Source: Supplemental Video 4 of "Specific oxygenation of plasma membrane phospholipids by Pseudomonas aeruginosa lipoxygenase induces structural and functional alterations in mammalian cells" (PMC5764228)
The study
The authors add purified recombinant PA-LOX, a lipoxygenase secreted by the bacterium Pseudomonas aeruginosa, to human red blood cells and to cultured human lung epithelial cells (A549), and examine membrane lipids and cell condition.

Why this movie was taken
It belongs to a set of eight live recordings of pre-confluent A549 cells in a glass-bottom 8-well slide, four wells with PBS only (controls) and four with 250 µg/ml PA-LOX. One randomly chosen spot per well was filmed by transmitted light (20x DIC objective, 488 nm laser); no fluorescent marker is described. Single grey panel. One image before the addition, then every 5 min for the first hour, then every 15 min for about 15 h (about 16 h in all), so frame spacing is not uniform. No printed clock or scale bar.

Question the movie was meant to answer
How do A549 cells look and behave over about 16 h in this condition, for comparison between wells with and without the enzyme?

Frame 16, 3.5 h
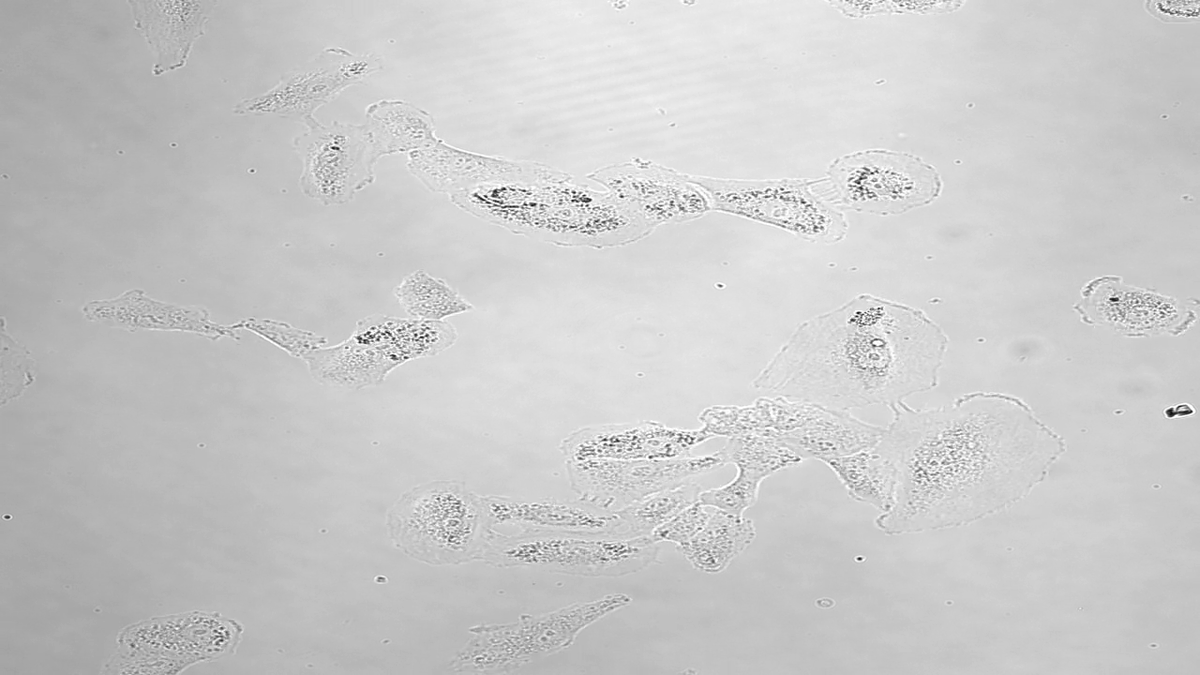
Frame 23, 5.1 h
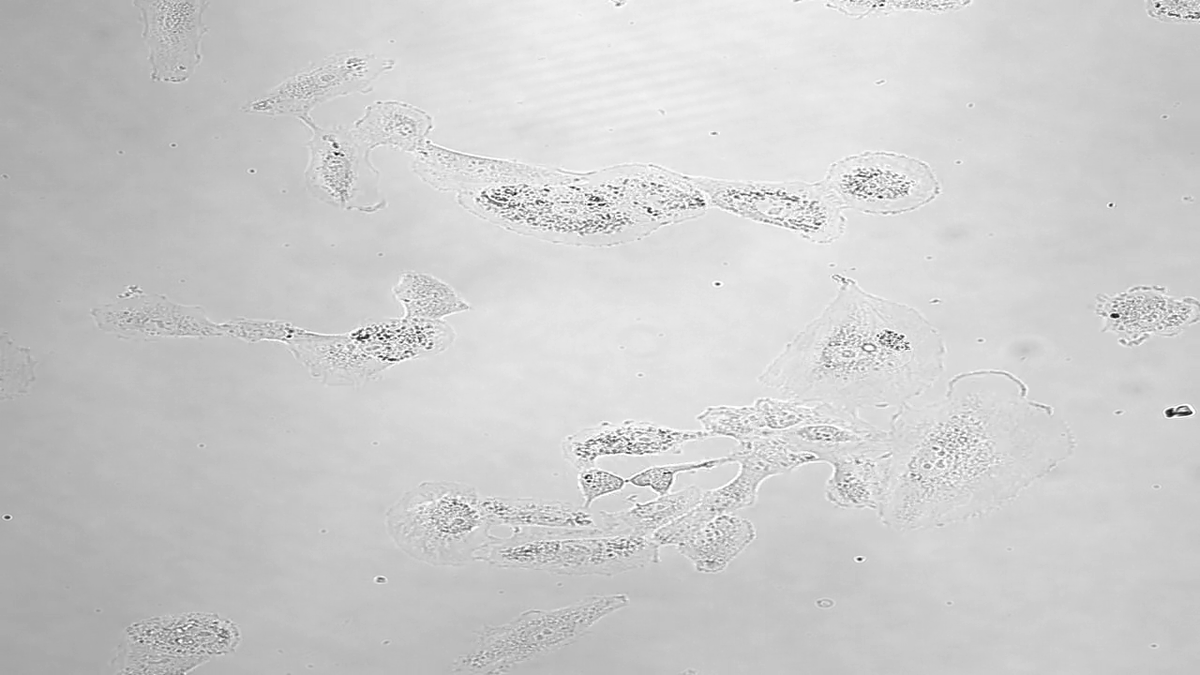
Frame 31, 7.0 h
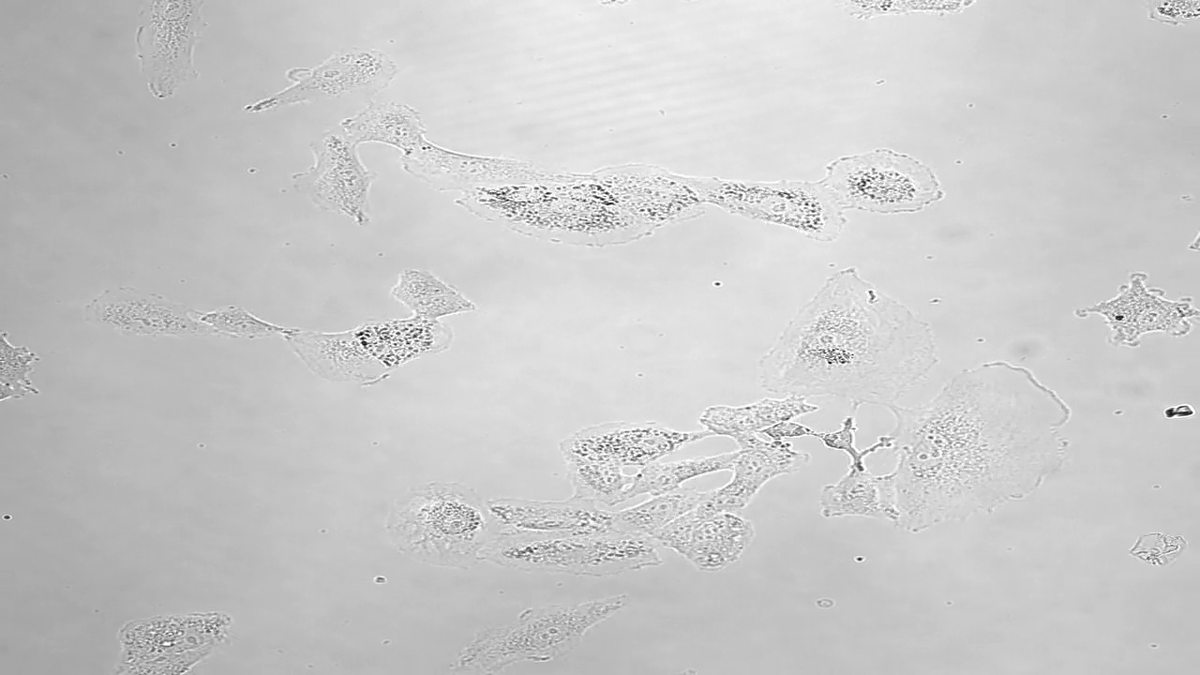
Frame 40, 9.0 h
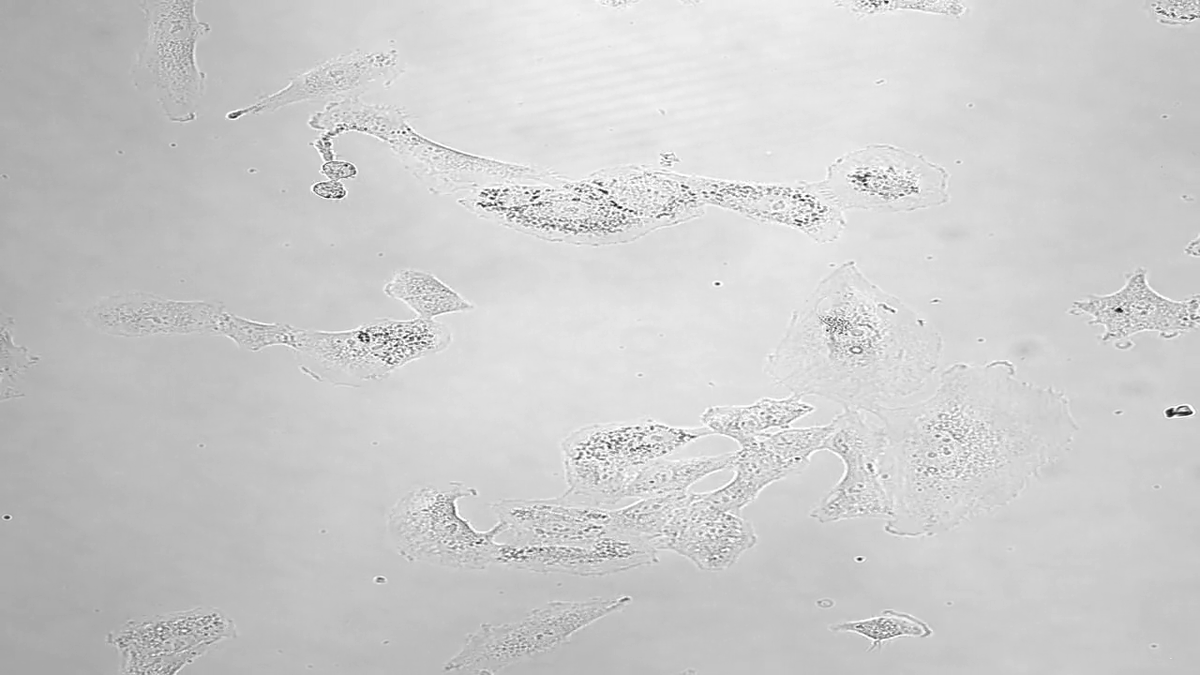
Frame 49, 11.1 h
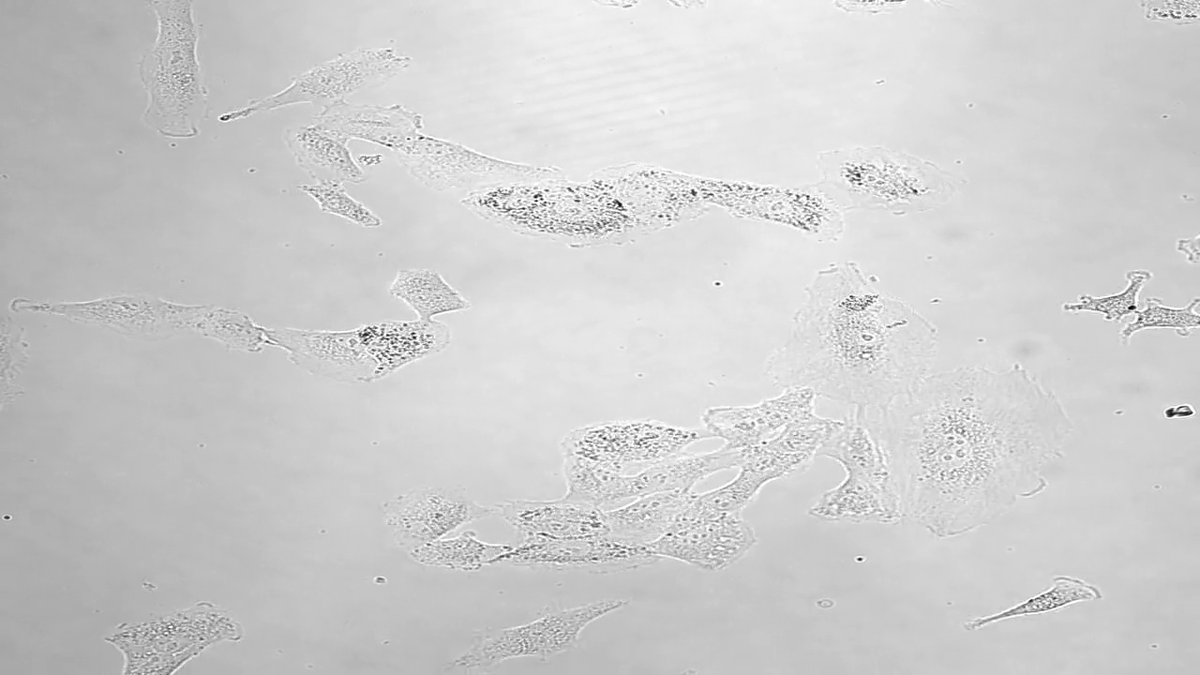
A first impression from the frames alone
A dead cell circles the nucleus of a living A549 cell about once per 8 h and begins a second turn. Seen: the granular cluster of the corpse is above the nucleus at 3.5 h, beside it at 5.1 h, below it at 7.0 h, on the opposite side at 8.1-9.0 h, above it again at 10.9-11.1 h, and on the first side again at 13.0 h. The direction never reverses, and the second turn seems slower after about 14 h. Known: nuclei can rotate under actin flow and microtubule motors, and dorsal actin flow can carry attached particles. Inference: a steady swirling flow or a rotating perinuclear region carries a large passive load for over 12 h. Delivery to one degradative site does not predict a full circuit.

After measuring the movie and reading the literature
Dead cell circles a living cell's nucleus
In one cell, a dead cell that drifted onto a broad living lung cell was carried once around its nucleus in about eight hours and about 140 degrees into a second turn; what carried it was not tested, but a slow swirling flow at the cell's top surface fits best.

First, what could not be tested: there is no actin or membrane marker, no z-section, no inhibitor and no second instance. The cause is inferred from one corpse on one cell.

What is seen. A floating dead cell, a dark granule mass inside a clear balloon, lands on the margin of a broad A549 cell at frame 4 and stays attached. From frame 16 it moves clockwise, as displayed, around the nucleus: above, right, below, left and above again by frame 49, then down the right side a second time. An automatic track of every frame, corrected for the movie's sideways stretch, gives about 500 degrees about the loop centre, with no backward step above 1.6 degrees. With the intervals in the Methods, the first turn takes about 8.25 h. Stage shifts are at most 0.4 px. The late slowing is real, and there is an earlier slow phase, about frames 43-52, that the first reader missed. The balloon outline is still beside the granules at frames 39-43 and 53-62, so it is the same corpse.

The interpretation is partly supported. It offered a swirling flow or a rotating perinuclear region. During the first half-turn the vacuole also swings about 180 degrees round the nucleolus. After frame 37 it stops and drifts slightly back, while the corpse advances some 250 degrees more. A rigidly rotating nucleus is therefore unlikely to be the whole carrier. A rod of debris also travels clockwise, but less far and with a partial reversal, so it supports swirl only weakly. Perinuclear texture is noisy and turns back late. A dorsal cortical flow fits best, about 60%; motion after engulfment remains possible.

How general. No circling corpse was seen in 0 of 5 other movies opened, though none showed a comparable landing and the scan was sparse. A mass in mmc8 stays fixed. The adjacent cell's nucleus makes no turn. One broad cell in mmc6 has a nucleus that turns roughly 220 degrees the other way, by eye, so no common direction can be claimed.

In print. The source paper used the videos for shape, lysis and mitosis counts; this event is not in the passages, Fig. 8 or supplement read. The nearest result is in Caco-2 cells: clockwise nuclear and cytoplasmic rotation near 50 degrees per hour for over 8 h, with dorsal beads carried round (PMC12387757). The first-turn rate here, about 43 degrees per hour, is close. Left as new are the cell type, the large dead load and the apparent uncoupling, in a single cell: a new case of a known kind.

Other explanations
(a) Nucleus and perinuclear mass rotate as one body with the corpse as passenger (about 15%). FOR: cluster and vacuole advance together in f16-35. AGAINST: from f37 the vacuole stays below the nucleolus and drifts back about 25 deg while the cluster advances about 250 deg. Texture gives about +130 deg in f16-43, then about -60 deg (hand sum of a check, weak). CAVEAT: one nucleolus and one vacuole do not prove nuclear rotation; either may simply have moved past the other.
(b) The corpse was engulfed and circles inside on microtubules or cytoplasmic flow (about 20%). FOR: it blurs among host granules at f36-45 and its outline later lies inside the cell outline. AGAINST: the balloon persists, not obviously smaller, to f62 and extends past the margin early. One focal plane cannot settle this.
(c) Nuclear wandering makes the angle look circular (about 2%). AGAINST: the loop closes in lab coordinates, 500 deg.
(d) Later granules belong to the host (about 2%). AGAINST: unbroken track and balloon outline.
(e) Medium currents push a tethered corpse (about 1%). AGAINST: slow one-way loop; fixed debris beside the cell is still.
(f) A PA-LOX effect: Fig. 8B matches mmc8 (enzyme) and Fig. 8A appears to match mmc4 (control), which fits mmc5 being control 4; excluded only if that file order holds.

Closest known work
PMC12387757 (eLife 2025; opened, passages only) is nearest: isolated Caco-2 cells. Same: one-way rotation of the perinuclear region near 50 deg/h for over 8 h, with microbeads on the dorsal surface carried round. Differs: Caco-2 not A549, beads not a dead cell, always clockwise, nucleus and surface both rotating; here the corpse goes on after the vacuole has stopped, and one A549 cell in mmc6 turns the other way. Left as new: one instance with a large dead cell as load, in A549, and the apparent uncoupling.
PMC6432717 (not opened, abstract opening): chiral actin swirling in confined fibroblasts, but not in non-keratinocyte epithelial cells; no load carried.
PMC5299216 (not opened, abstract opening): beads moved by retrograde flow on lamellipodia, not round the nucleus.
The efferocytosis search returned no circling corpse in the abstract openings shown.

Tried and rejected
Polar correlation of perinuclear texture: a synthetic 10 deg rotation was recovered (r 0.997), but real pairs gave r 0.3-0.6 and a net reversal after f43, so it is weak and partly adverse. Cluster versus nucleolus position: r about 0.34 in x and y, uninformative. Angles without aspect correction gave 476-518 deg; superseded by a check. Dark-cluster peak lists found no travelling corpse elsewhere but mix host granules and debris. Debris in mmc6 tumbles beside a small cell and does not circle it.

